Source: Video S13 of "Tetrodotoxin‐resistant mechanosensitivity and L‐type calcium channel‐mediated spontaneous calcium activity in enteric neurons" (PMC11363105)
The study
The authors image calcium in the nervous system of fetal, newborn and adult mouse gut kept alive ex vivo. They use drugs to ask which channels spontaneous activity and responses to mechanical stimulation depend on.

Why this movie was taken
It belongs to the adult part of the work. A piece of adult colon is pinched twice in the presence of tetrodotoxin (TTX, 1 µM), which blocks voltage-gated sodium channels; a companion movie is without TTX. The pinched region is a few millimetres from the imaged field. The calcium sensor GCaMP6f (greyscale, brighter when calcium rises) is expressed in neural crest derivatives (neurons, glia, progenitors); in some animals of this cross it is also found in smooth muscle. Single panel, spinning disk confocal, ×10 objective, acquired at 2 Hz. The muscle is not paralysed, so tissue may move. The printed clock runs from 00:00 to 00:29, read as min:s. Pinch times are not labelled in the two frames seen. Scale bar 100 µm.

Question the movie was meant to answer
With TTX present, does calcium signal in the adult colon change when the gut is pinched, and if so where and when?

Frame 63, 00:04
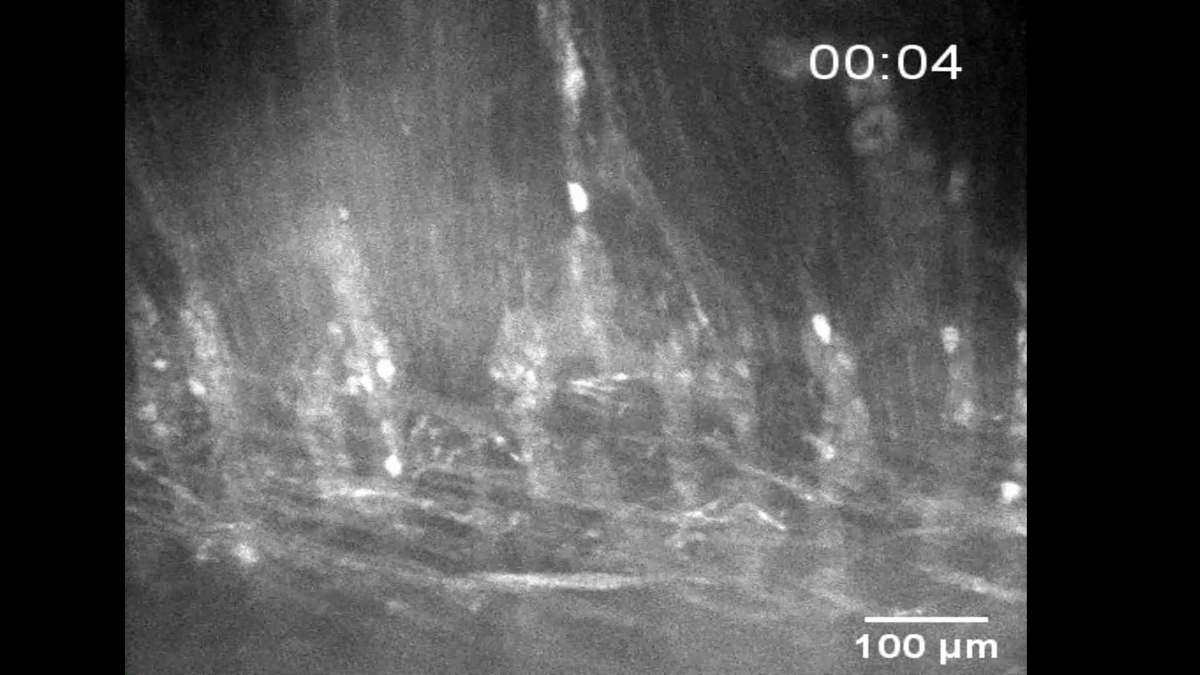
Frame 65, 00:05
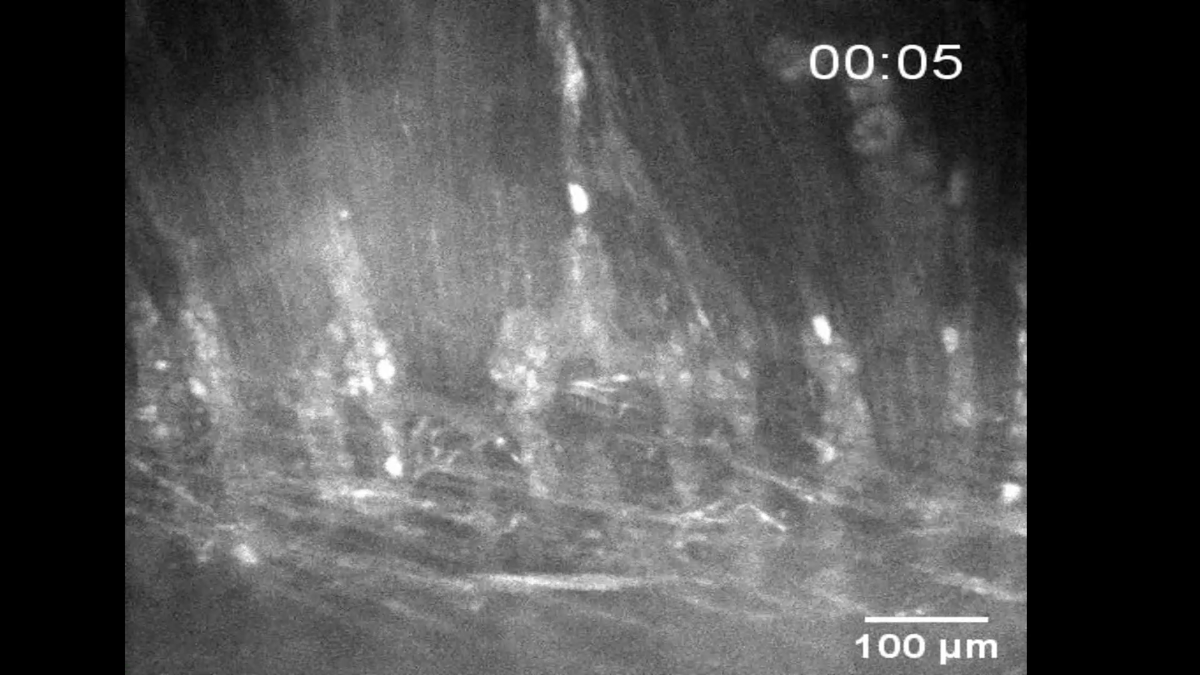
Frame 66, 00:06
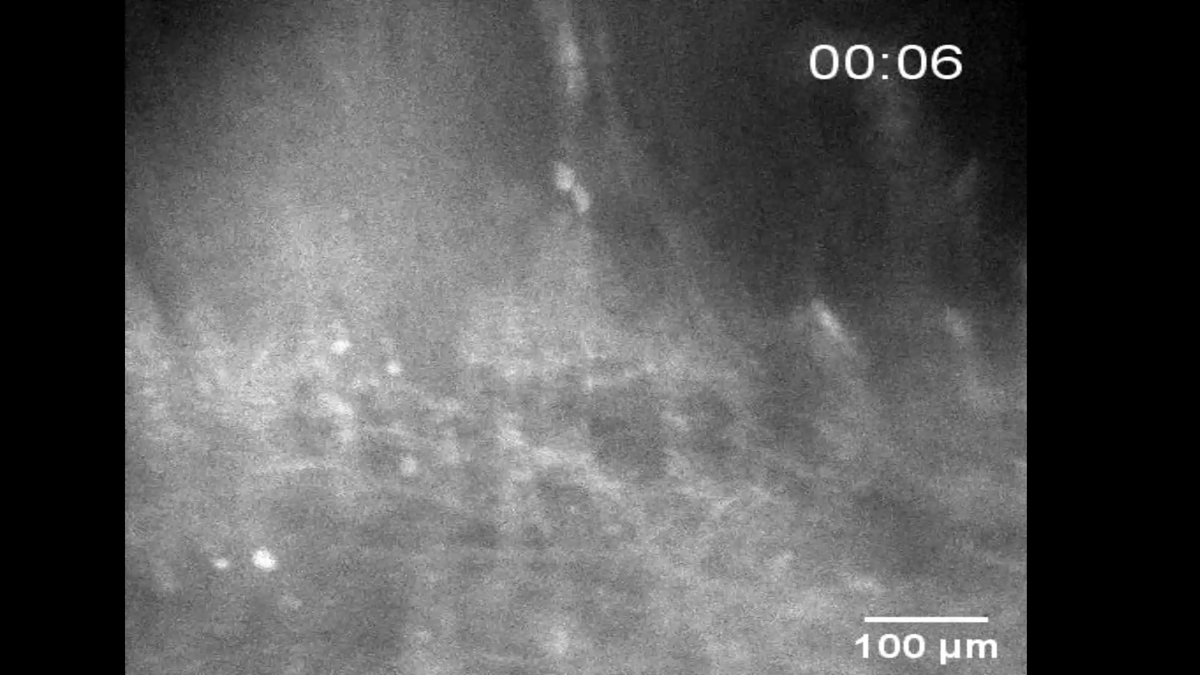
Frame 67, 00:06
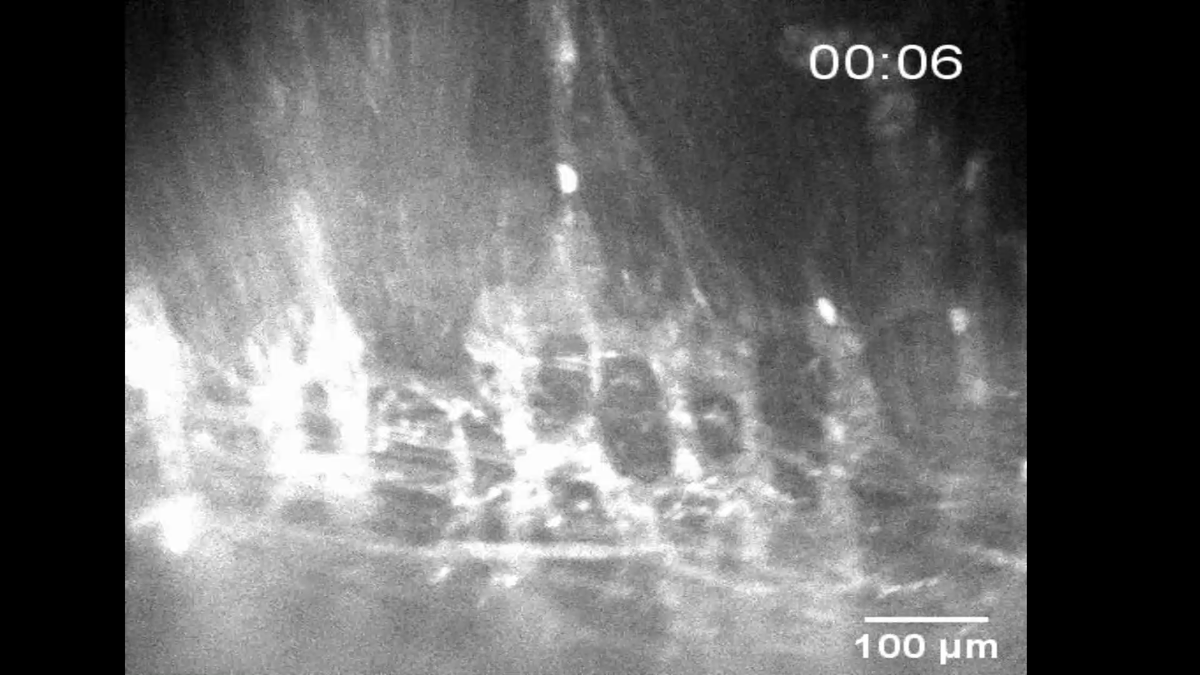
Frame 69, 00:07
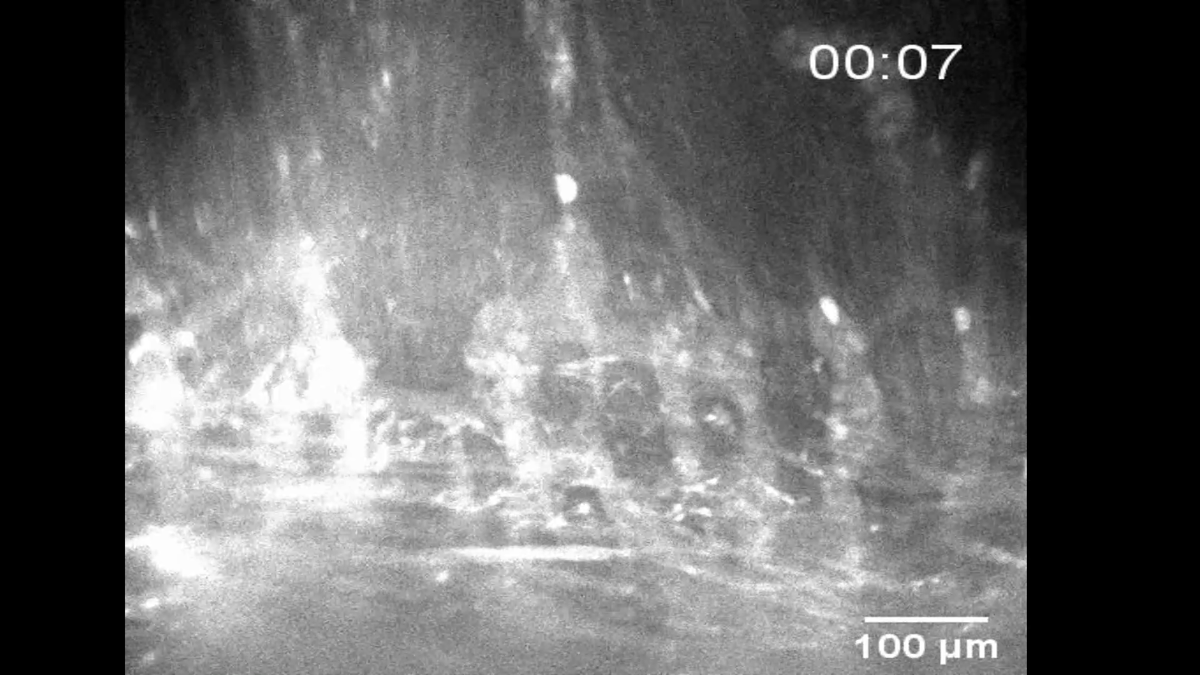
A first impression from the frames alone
With TTX present, plexus calcium rises within about one frame of the jolt, and strongly only in certain places. When focus returns at frame 67, the left ganglia are saturated. The lower central meshwork is very bright, while the right ganglion and the upper part of the same central column look almost unchanged. The response is therefore patterned along both axes, not only by distance from one side. A conducted nerve volley blocked by TTX could not easily produce this. Local deformation of the lower strands, TTX-resistant conduction, or a strand-rich cell type such as glia could (inference). The wall also moves most on the left, which suits local strain, but cells on that side may simply be nearer the pinch.

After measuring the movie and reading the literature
Pinched colon lights up patchily despite nerve block
In one movie of adult mouse colon with nerve impulses blocked by tetrodotoxin, one jolt is followed within about a second by a calcium rise that is strong on the left and in lower strands and almost absent on the right; the paper already reports the rise, and what causes the uneven pattern is untested.

The cause of the pattern could not be tested: pinch position is unlabelled, there is no depth stack, and only one jolt is visible in the only adult TTX movie.

That jolt throws the wall out of focus at frame 66. When focus returns at frame 67, part of the nerve plexus is intensely bright. After aligning the tissue, the far-left strand had risen 62%, the left ganglion at least 35% (it saturates) and the lower central column 45%, against 16% in that column's upper part and nothing in the right ganglion. The first reader's pattern is there.

It is not focus alone. Two of two bright landmark cells regain their pre-jolt brightness at once, and the very bright area shrinks from 16.5% to 2.7% by the end. But several measurements weaken a purely neural reading. The lower-left muscle region rose as much as any ganglion, 65-77%. Gaps on the left brightened as much as strands. A lower strand lost almost half its contrast while gaining 27% brightness. What is specific to the lower central struts, an excess over their gaps of 34 grey levels, fades to 9 within five frames.

The local-strain explanation did not gain support. Shear correlates with response, but the correlation vanishes once position is removed. Strain during the jolt or out of plane was not visible, so this is not an exclusion. "Within one frame" is too strong: onset lies between frames 65 and 67, about 1 s.

Unevenness does not need TTX. It appears by eye in 3 of 4 other pinch movies: S12 and S8 without TTX, S10 with it. In S8 and S10 the bright area grows over about 2.5 s, which could be spread or refocusing; in S13 it only shrinks. The fourth movie, S14 under synaptic block, shows no plexus rise by eye, but its poorly aligned tiles change by up to 22%, and muscle is labelled.

The source paper reports the TTX-resistant rise in adult colon (n = 3) and prints this frame with arrowheads on the responding areas. The unevenness is not measured there. The nearest independent work shows that a minority of mouse colonic neurons respond to ganglion deformation.

Conclusion: a real, already published response. Its patchiness most simply follows position, plausibly distance from the pinch, with haze and perhaps muscle signal added. Local strain, glia or slow spread remain possible. Controlled indentation, volumetric imaging and a calcium-insensitive label would decide.

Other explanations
Overlapping probabilities.
1. Local strain selects the responders, about 25%. The test went against it: shear correlates with dF/F (rho 0.55-0.82), but with x and y removed the value is -0.06 to 0.14, and -0.22 to 0.16 for other strain measures. Displacement with position removed is negative (-0.08 to -0.33). Flow strain after the jolt cannot show peak or out-of-plane strain, so this is not an exclusion.
2. Tissue or depth shift alone, about 10%; as a contributor in the lower field, likely. For: contrast loss in a lower strand, brightening gaps, typical 14 px displacement, S14 tile changes. Against: landmark cells and the decay.
3. Smooth-muscle calcium or its haze, about 25% as a contributor. For: muscle regions on the left rise 23-77% and about 20% of embryos of this cross express GCaMP in muscle. Against: central struts exceed their gaps.
4. Slow TTX-resistant spread by synapses or glia, about 25%. For: in S10-TTX the very bright area of the right third grows 5.3, 9.0, 12.4% over frames 133-137 and in S8 total area grows 4.2 to 12.0% over frames 19-24; paper reports block by low-calcium, high-magnesium solution. In S13 a few upper and right regions peak late (frames 70-72). Against: bright area in S13 is largest at the first sharp frame; refocusing could give the S8 and S10 growth.
5. Incomplete TTX block, about 10%: no positive control in this movie.
6. Glia: cannot tell; the reporter labels neurons and glia.

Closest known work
Nearest: PMC11363105 (source, opened): same rise and same frame printed. Left as new: only the measured unevenness in one movie.
PMC3388088 (opened in passages): in mouse ileum and colon a minority of myenteric neurons (15% in colon) fire on ganglion deformation, more with greater deformation, also under synaptic block. Same: uneven mechanical response in mouse colon. Differs: spikes, direct probing of single ganglia, no TTX calcium map.
PMC9991307 (opened): distension raises calcium in over 85% of colonic myenteric neurons, reduced by gadolinium and paxilline. Differs: distension, no TTX or map in the abstract.
PMC4639702 (opened in passages): mouse colon neurons and glia; under hexamethonium a few neurons per ganglion respond to stretch or mucosal stimulation, no glia. Differs: no TTX pinch.
PMC7418028 (abstract only): compression or stretch responses in 5-24% of pig and human submucosal neurons.

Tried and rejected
Defocus as sole cause: unlikely, as 2 of 2 landmark cells recover brightness. Strain as predictor: lost once position was removed. Outward spread in S13: no growth of bright area after frame 67, though a few regions peak late.
Failed or unusable: rigid alignment of S12 pinch 2 (correlation 0) and weak alignment of S12 pinch 1 (0.65-0.77) and S14 (0.59-0.66); red-channel trace of S10, remeasured in green, where one of 24 tiles stayed at +1%; S8 per-pixel overlap, confounded by motion; a check returned nothing, rerun as a check. In frames 108 and 231 of S12 the whole field flashes bright for one frame at the pinch, a reminder that movement brings other tissue into view. The right side of S13 ends below baseline (far right -8% at frame 105), so small late values are affected by drift.

